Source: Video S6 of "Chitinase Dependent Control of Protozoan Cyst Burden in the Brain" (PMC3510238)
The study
The authors ask how the immune system deals with the cyst stage of the parasite Toxoplasma gondii, which persists in the brain. They study macrophages from mice, and test whether AMCase, a mammalian enzyme that can cut chitin (a component of the cyst wall), has a role.

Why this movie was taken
It is the untreated wild-type condition in a set of cultures that also includes macrophages lacking AMCase and macrophages pretreated with cytokines. Cysts of the Me49 strain, purified from brains of infected mice, were put in 96-well plates (50 per well) with 200,000 bone marrow-derived macrophages from wild-type mice, without polarizing treatment. The frames are a single greyscale transmitted-light view, with no fluorescent colour, clock or scale bar. Images were taken every 10 min at 37°C and 5% CO2. The caption says 16 h, but the file has 87 frames, or about 14 h at that interval; the reason for the difference is not known.

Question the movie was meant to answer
What happens to cysts and macrophages over time when they are cultured together?

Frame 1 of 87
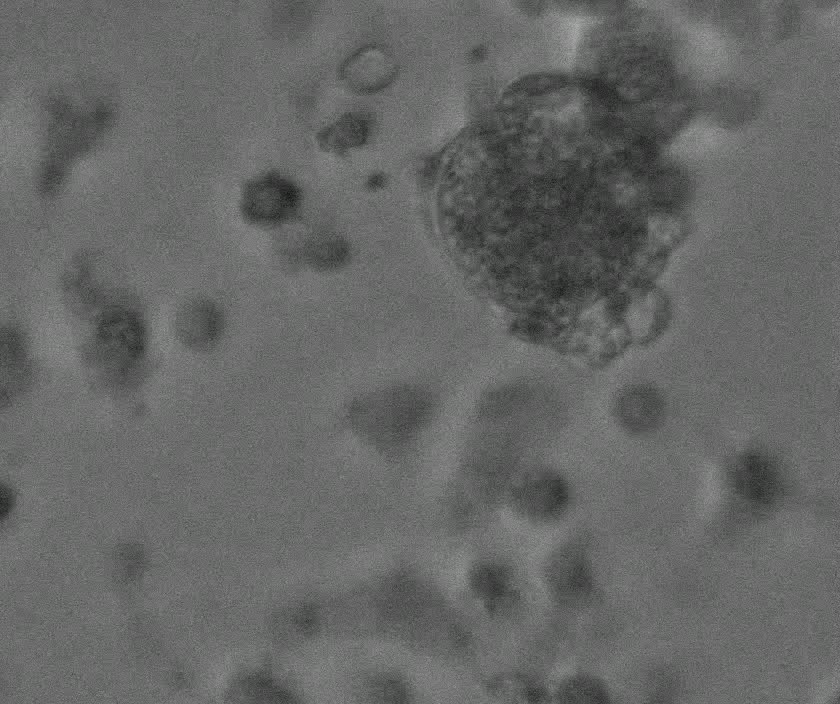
The system pairs a dormant parasite with the phagocytes that might clear it. A Toxoplasma cyst is a sac of slowly dividing bradyzoites inside a wall that the parasite builds beneath the membrane of its host cell's vacuole; the wall carries glycoproteins and sugars that a chitinase can attack, although true chitin is disputed [PMC7056803]. Freed from brain tissue, it meets macrophages directly. Macrophages crawl, probe and engulf, but an intact cyst is usually much larger than one of them, so they would probably have to breach the wall or attack it as a group. AMCase, which cuts chitin, is a candidate tool, and these unpolarized wild-type cells show what macrophages do when they can make it.

At the start, the large, rounded, densely granular body is most likely the cyst, its texture fitting packed bradyzoites, though single parasites are not resolved. A thin, smooth rim on its free side suggests that the wall is intact there. Several rounded cells, probably macrophages, already lie against the opposite side and lower edge, where small clear vesicles or blebs blur the boundary; whether these belong to macrophages, cyst or brain debris cannot be told. Other cells are scattered nearby, mostly out of focus. The spread ones are macrophages, but the smallest smooth spheres may be blood cells or debris from the brain preparation, since similar bodies are plentiful in this study's cysts cultured without macrophages. One frame cannot show whether contact is active attack or simple adhesion.

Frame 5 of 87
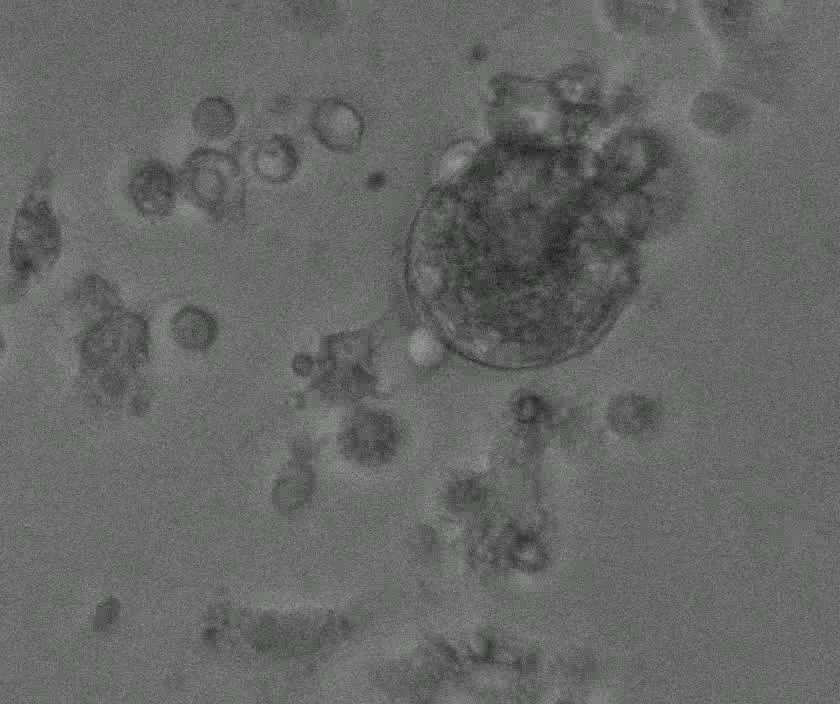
Macrophages are handling the cyst without having visibly breached it. Over about 40 minutes, the cyst shifts and appears to roll: a clear bleb on its free flank travels down the rim, while the vesicles that blurred its lower edge are carried around or lost from view. This exposes a smooth, continuous rim there, so that earlier blurring was probably attached material rather than damage. The rim is doubled in places, and the band between its lines is about 4% of the cyst's width. The wall itself is only 0.2 to 0.85 µm thick [PMC7056803], so on a cyst of about 50 µm that band is too thick to be wall alone. A thin macrophage or host-cell layer may already cover it.

Traction from the attached cells could turn the cyst, since adherent macrophages pull through actin and myosin, though fluid drift could add to it. Rounded cells stay bunched on the far and upper sides. One spread macrophage stretches from below to the cyst's edge, then is found shortened and compact beside it ten minutes later, which fits probing followed by contraction, without engulfment.

The granular contents remain enclosed. Paler patches on the crowded side may be overlying cells, so they are not yet evidence of entry or bradyzoite loss. Nothing here reports AMCase activity.

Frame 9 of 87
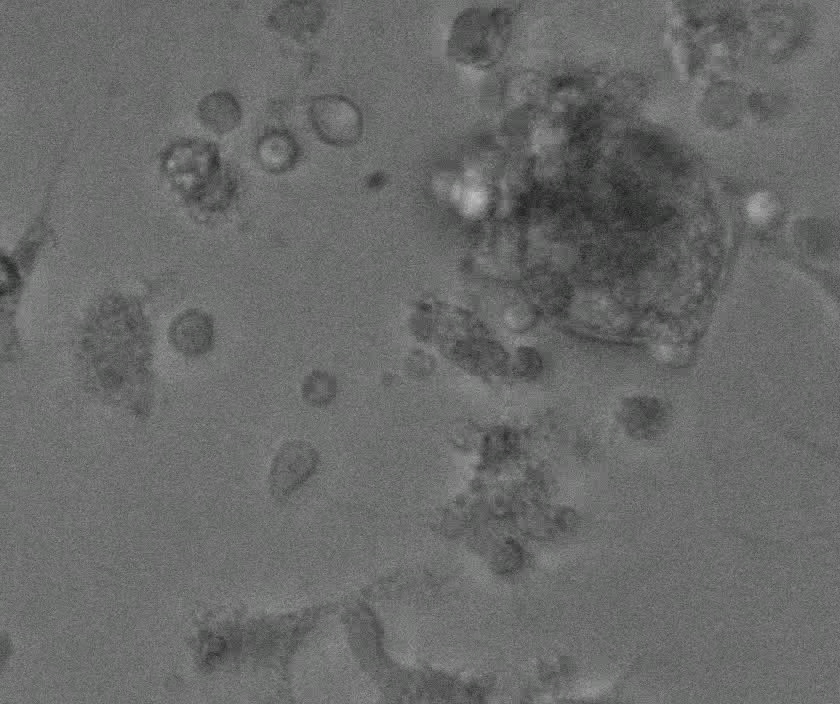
The macrophages are now moving and deforming the cyst, though a breach is still not shown. The cyst keeps rolling the same way: the clear bleb passes under its lower edge and up the opposite flank, then sits just off the surface. The roll also carries the crowded upper side onto the formerly free flank, so the ragged, vesicle-rich border there need not mean that the wall dissolved.

The change of shape is newer. The cyst was round and is now angular, with a flattened lower edge and a corner, and a spread macrophage has extended to its far side. Actomyosin traction from opposing cells probably strains the wall; local weakening or a macrophage sheet draped over it could look similar.

Contact is also reversible: one macrophage stretches onto the cyst trailing a long, thin tail, then rounds up and separates within about 20 minutes. The granular contents stay together, with no visible bradyzoite release.

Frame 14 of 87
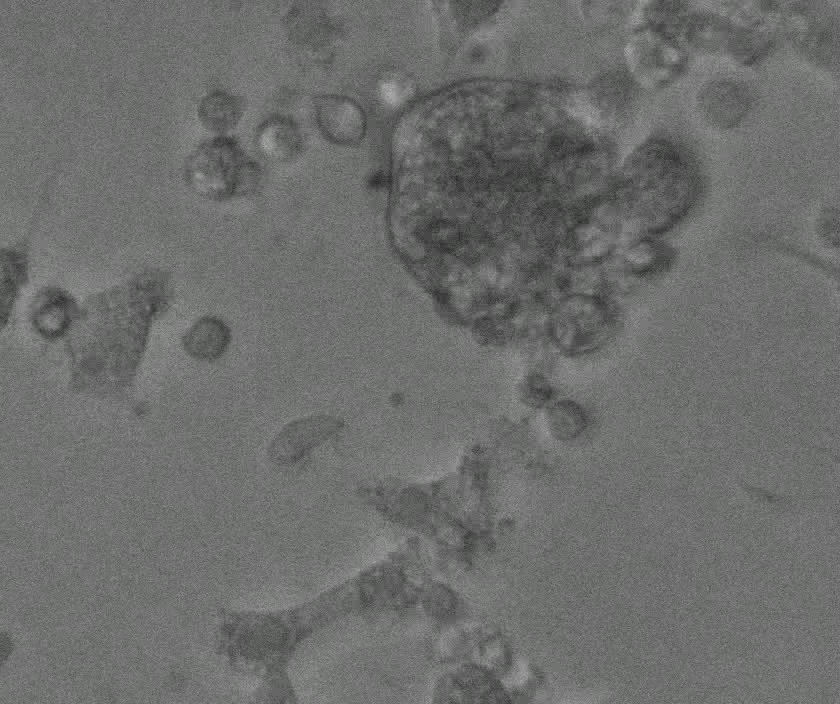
The macrophages stay gathered on one pole of the cyst while the opposite wall remains closed. The cyst jumps away from the spread cells below it within ten minutes, drifts back over the next half hour, then slows. It keeps rolling the same way, carrying the clear vesicles and crowded cells from one flank, under the lower edge and onto the other. The newly exposed side has a smooth, continuous rim and is rounded, so the earlier corner was reversible strain or a viewing effect, not lasting wall damage.

Recruitment probably continues: the macrophage just below sends a pointed extension toward the cyst and is then lost in its cell crowd.

A rounded, granular lobe also emerges beside the crowd, with a deepening notch between it and the cyst. It may be an attached macrophage rolled into profile, since a similar dark round patch overlay the cyst earlier, but bulging contents through a weakened wall would look alike. No bradyzoite release is visible.

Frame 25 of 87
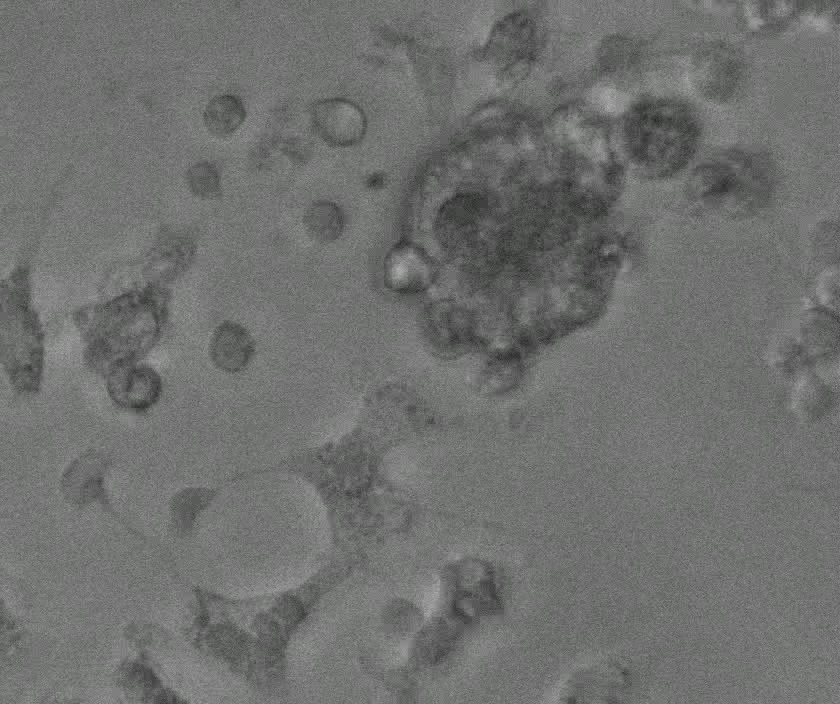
The macrophages have gone from crowding one pole of the cyst to spreading around much of it. Early on, the cyst is round with a clear double rim on its free side, and cells trail from its lower edge like a chain. Over the next hour, that chain is drawn up into a compact cluster, cells appear on the formerly bare flank, and a macrophage then stretches as a taut sheet along the far lower edge. Such flattening probably reflects actin-driven spreading on a target too large for one cell to engulf.

The lobe I could not identify was most likely a macrophage: it elongates into a tapered spindle still anchored to the cyst, then shortens, and separate cells lie beside that flank, so contact there was probably reversible.

By now a rim can be followed along only one flank, the outline is lumpy, and the dense core is patchier, with a dark round body over or inside it. The granular body also measures roughly a tenth narrower than at frame 14. Overlying cells or a different optical section could explain all this, so a local breach is possible but not shown. No bradyzoites are seen escaping.

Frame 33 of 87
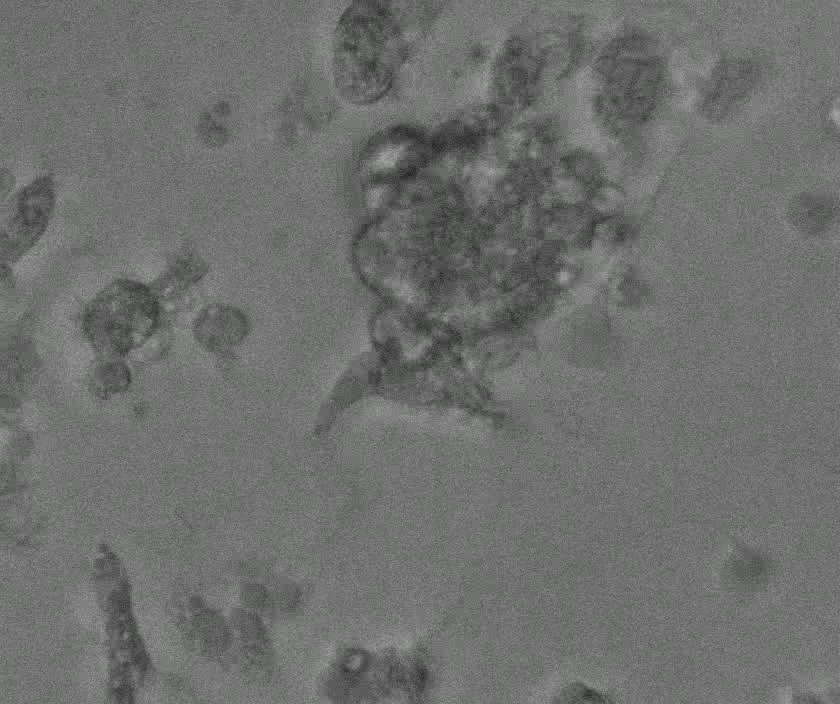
A spread macrophage has been recruited onto the cyst, while those already attached keep pulling on it. The newcomer leaves the web of cells below, reaches the cyst's lower edge within about 30 minutes and trails a thin tail that is then withdrawn. It stays and spreads as a sheet with a concave free edge, as expected of a cell under actomyosin tension between cyst and substrate.

On the opposite side, the cyst complex stretches toward a tapered macrophage, then becomes compact again, so this strain is largely reversible. A smooth rim reappears on one flank, and the dark round body seen earlier is gone within ten minutes; both weaken my case for a breach then. A pale gap that opens briefly beneath a taut outer line could be a macrophage sheet tented over the cyst, or wall separating from its contents.

Under this pull the cyst is shrinking in outline and turning paler. Its core now passes about 77% of background light, against about 68% in the first hour, and its body is about a fifth narrower than it was then. Flattening would pale the core but widen it, so compression or slow loss of contents fits better, though the focal plane may cut the body off its equator. Vesicles and lobes crowd the margin, and no bradyzoite release is visible.

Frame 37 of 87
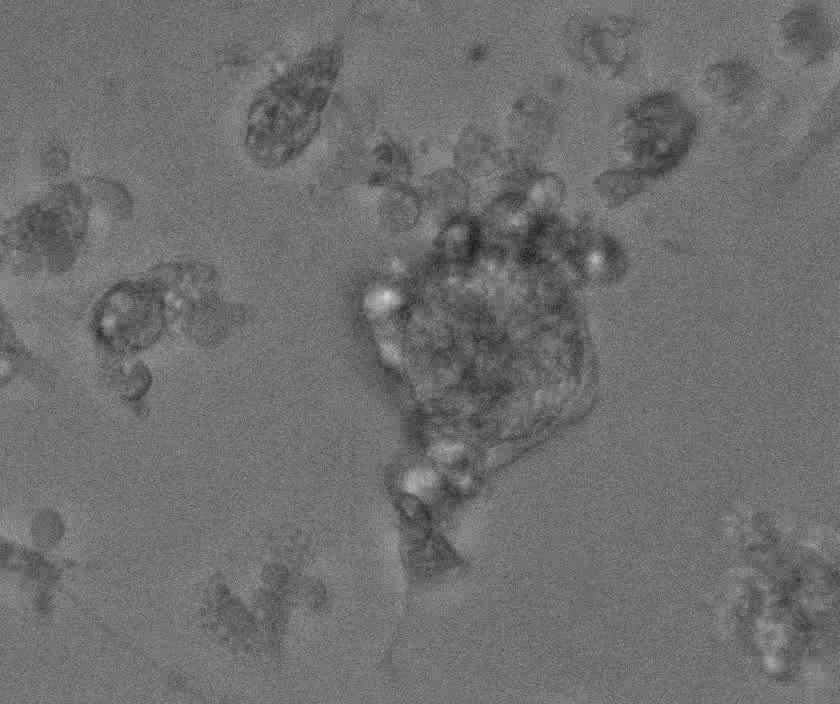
A fresh macrophage has been recruited onto the cyst, while the one that had spread along its lower edge proved less settled than I suggested. That sheet frays and is drawn in or lost from view within about 20 minutes, as the cyst shifts down toward the cells below. A spindle-shaped macrophage there then extends toward it and, in the last ten minutes, is most likely the triangular cell now fixed to its lower tip, trailing a long, thin tail. Repeated arrivals fit attraction by the cyst or by the macrophages already on it, though chance encounters are possible.

The free flank stretches toward this cell, and fine, taut lines lie outside the granular core across a paler band. This could be wall or membrane lifted and folded by actomyosin pull, or a thin macrophage sheet. At the opposite pole, the crowd loosens into pale, rounded bodies, probably cells or blebs. The core turned patchy and then evenly granular again, so the patchiness itself was reversible. Its overall paling was not: the core keeps lightening slightly, to about 80% of background, so slow loss of contents stays possible. No bradyzoites are seen escaping.

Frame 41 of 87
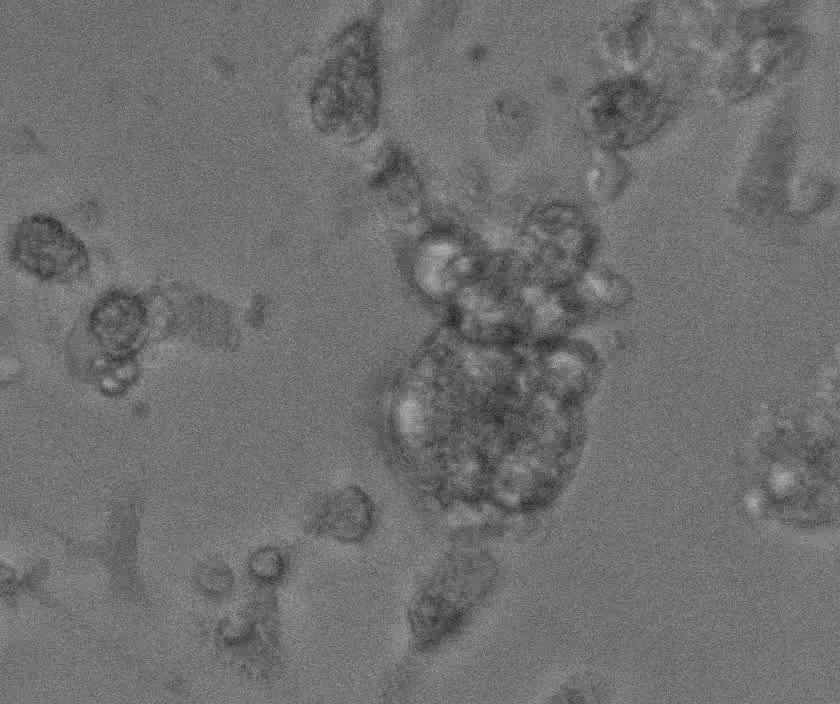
The cyst is released from the pull at its lower tip and rounds up again, but as a smaller, paler body, while the macrophages at the opposite pole gather into a compact cap. The triangular cell I called fixed to the tip was not: it stretches into a long spindle within ten minutes, then is gone from there, and a flat cell lying free below may be the same one. Losing that anchor probably let the cyst recoil, so the earlier angular outline and taut lines were mostly reversible strain.

Its size has not recovered. The round core is now nearly 30% narrower than in the first hour, about half the cross-section, and passes roughly 80% of background light instead of 68%. Loss or compaction of contents could do this while an outer rim still looks closed; an off-centre optical section could exaggerate it.

Clear blebs are carried from the lower edge up one flank to the cap within about 30 minutes, which fits continued rolling. A thin, pale crescent then lies outside a dark, continuous inner rim and shrinks ten minutes later, favouring a macrophage sheet over lifted wall. A sharp notch now separates cap from cyst, and another macrophage lies close below.

Pale round spots make the core coarser, perhaps from overlying vesicles or early internal damage, and no bradyzoites are seen outside.

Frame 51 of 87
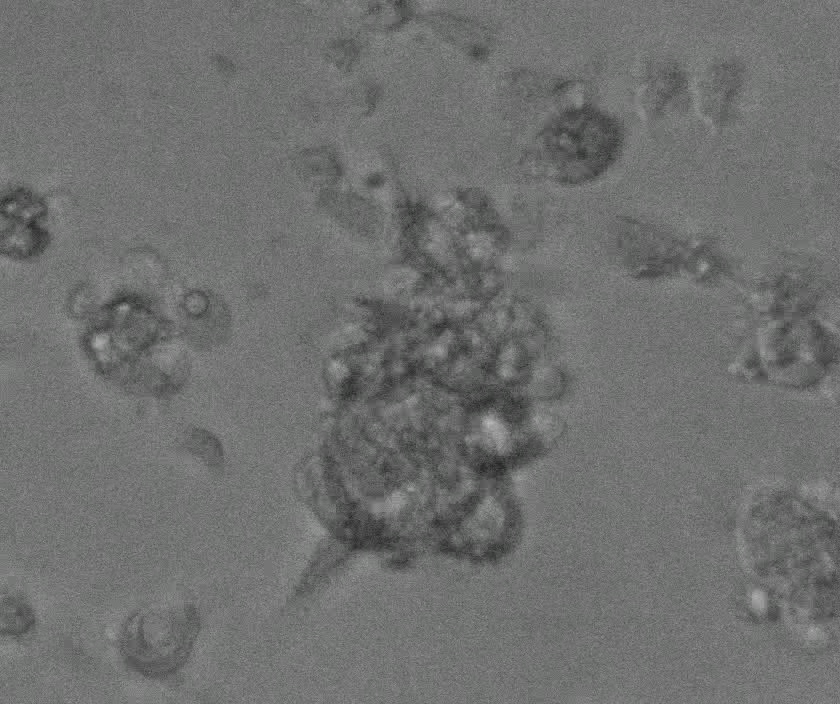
The macrophages go from a cap on one pole to surrounding much of the cyst. For roughly the first 30 minutes, the cyst keeps a rim, doubled in places, around an evenly granular core. Pale spots then return over the core, so overlying vacuoles or internal damage both remain possible. The macrophage below reaches the lower edge after about 50 minutes and stays, probably becoming the rounded lobe there. At the same time, a second, spread macrophage reaches the cyst with one long process, shortens into a spindle within about 20 minutes, then comes back into contact and leaves a pointed tail toward the substrate. Macrophages thus test the cyst and let go before committing.

Clear, rounded bodies appear over the core and shift between frames, while a large one in the cap swells and is then lost from view. They could be macrophage vacuoles, blebs or local swelling of the cyst.

The notch between cap and cyst has now closed. Just before the end, a rim could be followed around only a granular disc about 60% of the starting width, which may be the remaining cyst or a macrophage lying over it. Collective spreading probably explains the lumpy outline. A breach beneath these cells is more plausible, but overlap could hide an intact wall, and no bradyzoites are seen escaping.

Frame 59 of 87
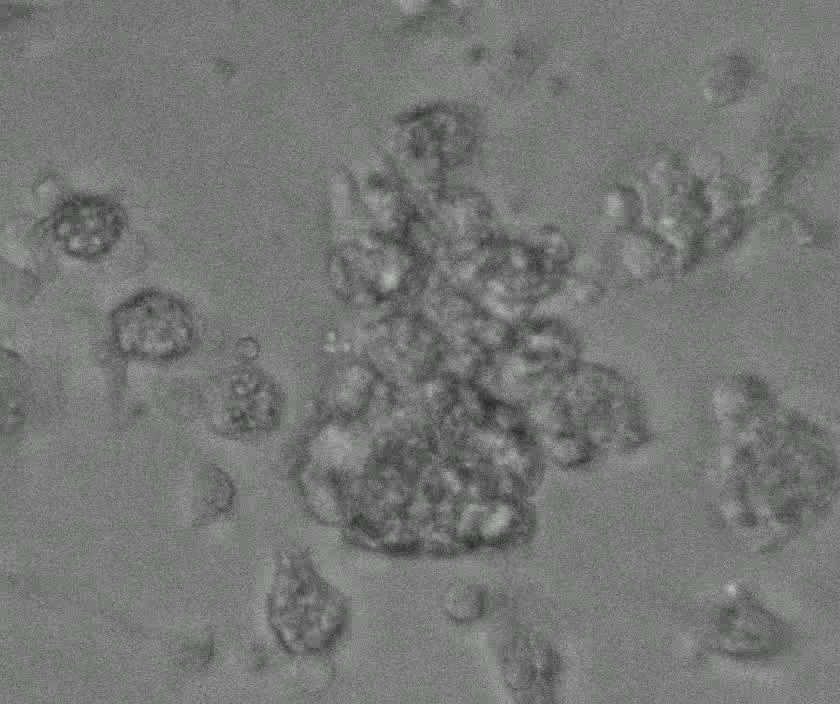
Macrophages both join and leave the pile, and the cyst is losing its identity as a single round body. A granular macrophage lying free on the cap's more crowded side approaches over about 30 minutes and docks on that flank. On the other flank, an attached macrophage rounds up and pulls off within about 30 minutes, for a time still joined through a small vesicular body; both then remain close by. A second attached cell there rounds up, then flattens into a pale sheet that persists. The pointed tail I took as a sign of joining was withdrawn or lost within ten minutes, so I cannot say whether that cell stayed.

Away from the cyst, the cap extends into a pile of distinct rounded cells, one briefly sending out a long, thin process, probably a traction-bearing protrusion.

The granular core turns coarse and lumpy and ends low and flat-bottomed, with no smooth double rim for roughly an hour. That duration makes wall breakdown beneath the macrophages more likely than before, although overlying cells and their vacuoles could still mask an intact wall. Neither bradyzoite escape nor uptake can be resolved, and AMCase's part remains unreported.

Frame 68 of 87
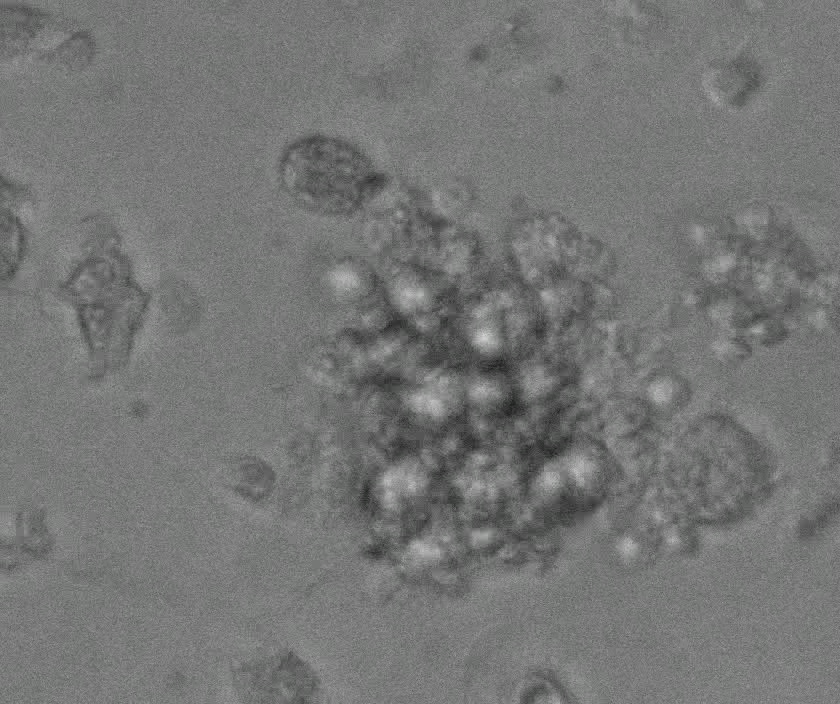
The macrophages have now overrun the cyst, and no single parasite body can be followed among them. Several spindle-shaped macrophages near one flank, one reaching toward the cluster, are mostly gone from there within 20 minutes as rounded cells line that side, so they probably joined. On the opposite flank, a broad granular cell or clump closes its gap and stays in contact. One rounded macrophage moves about just beyond the cap, touching it and drawing away; the dark point often seen between them is a stationary speck, not a cell bridge.

About 40 minutes in, the core is still a granular, angular block with a flat lower edge. Over the next 20 to 40 minutes, rounded bodies with bright centres replace it, and the lower edge then becomes ragged. This is the strongest evidence so far for loss of the cyst wall, perhaps with macrophages dividing up the contents, although cells piling over an intact cyst could look similar. The bright centres may be vacuoles, or rounded cells focusing light above the focal plane. No bradyzoite release or uptake is resolved.

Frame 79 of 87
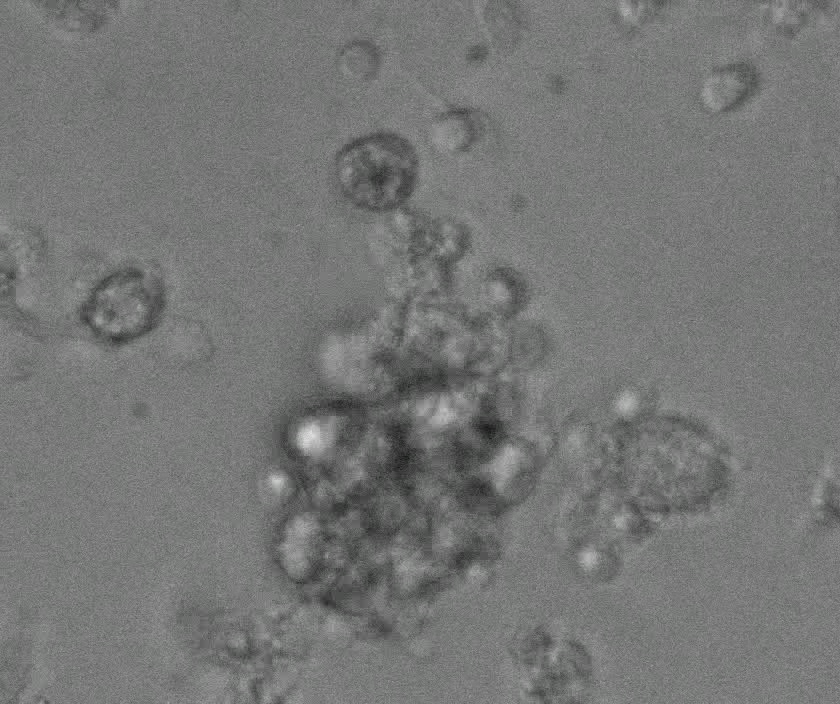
The macrophages keep working on the cyst as a loose, mobile aggregate, with contacts forming on one side and failing on another. A spread macrophage below sends a long, thin process to the lower edge, then rounds up within about 20 minutes, and a taut, tapered process links the mass to the substrate there later. The aggregate narrows and shifts toward that side, which fits actomyosin traction. On the opposite flank, the granular cell or clump that I said stayed in contact ends across a clear gap. The rounded macrophage beside the cap presses directly against it about 40 minutes in, then draws away across a gap within another 40 minutes, and the cap thins to a short chain of cells.

The middle of the mass becomes darker over the first hour, as expected when cells pile up in depth. About 70 minutes in, a broad, granular body with a curved outer edge reappears, then breaks into uneven lobes within 20 minutes. It could be remaining cyst or a macrophage sheet over other cells, so complete wall loss is less certain than I implied. The absence of any lasting smooth rim still favours breakdown, but bradyzoite escape or uptake cannot be resolved.

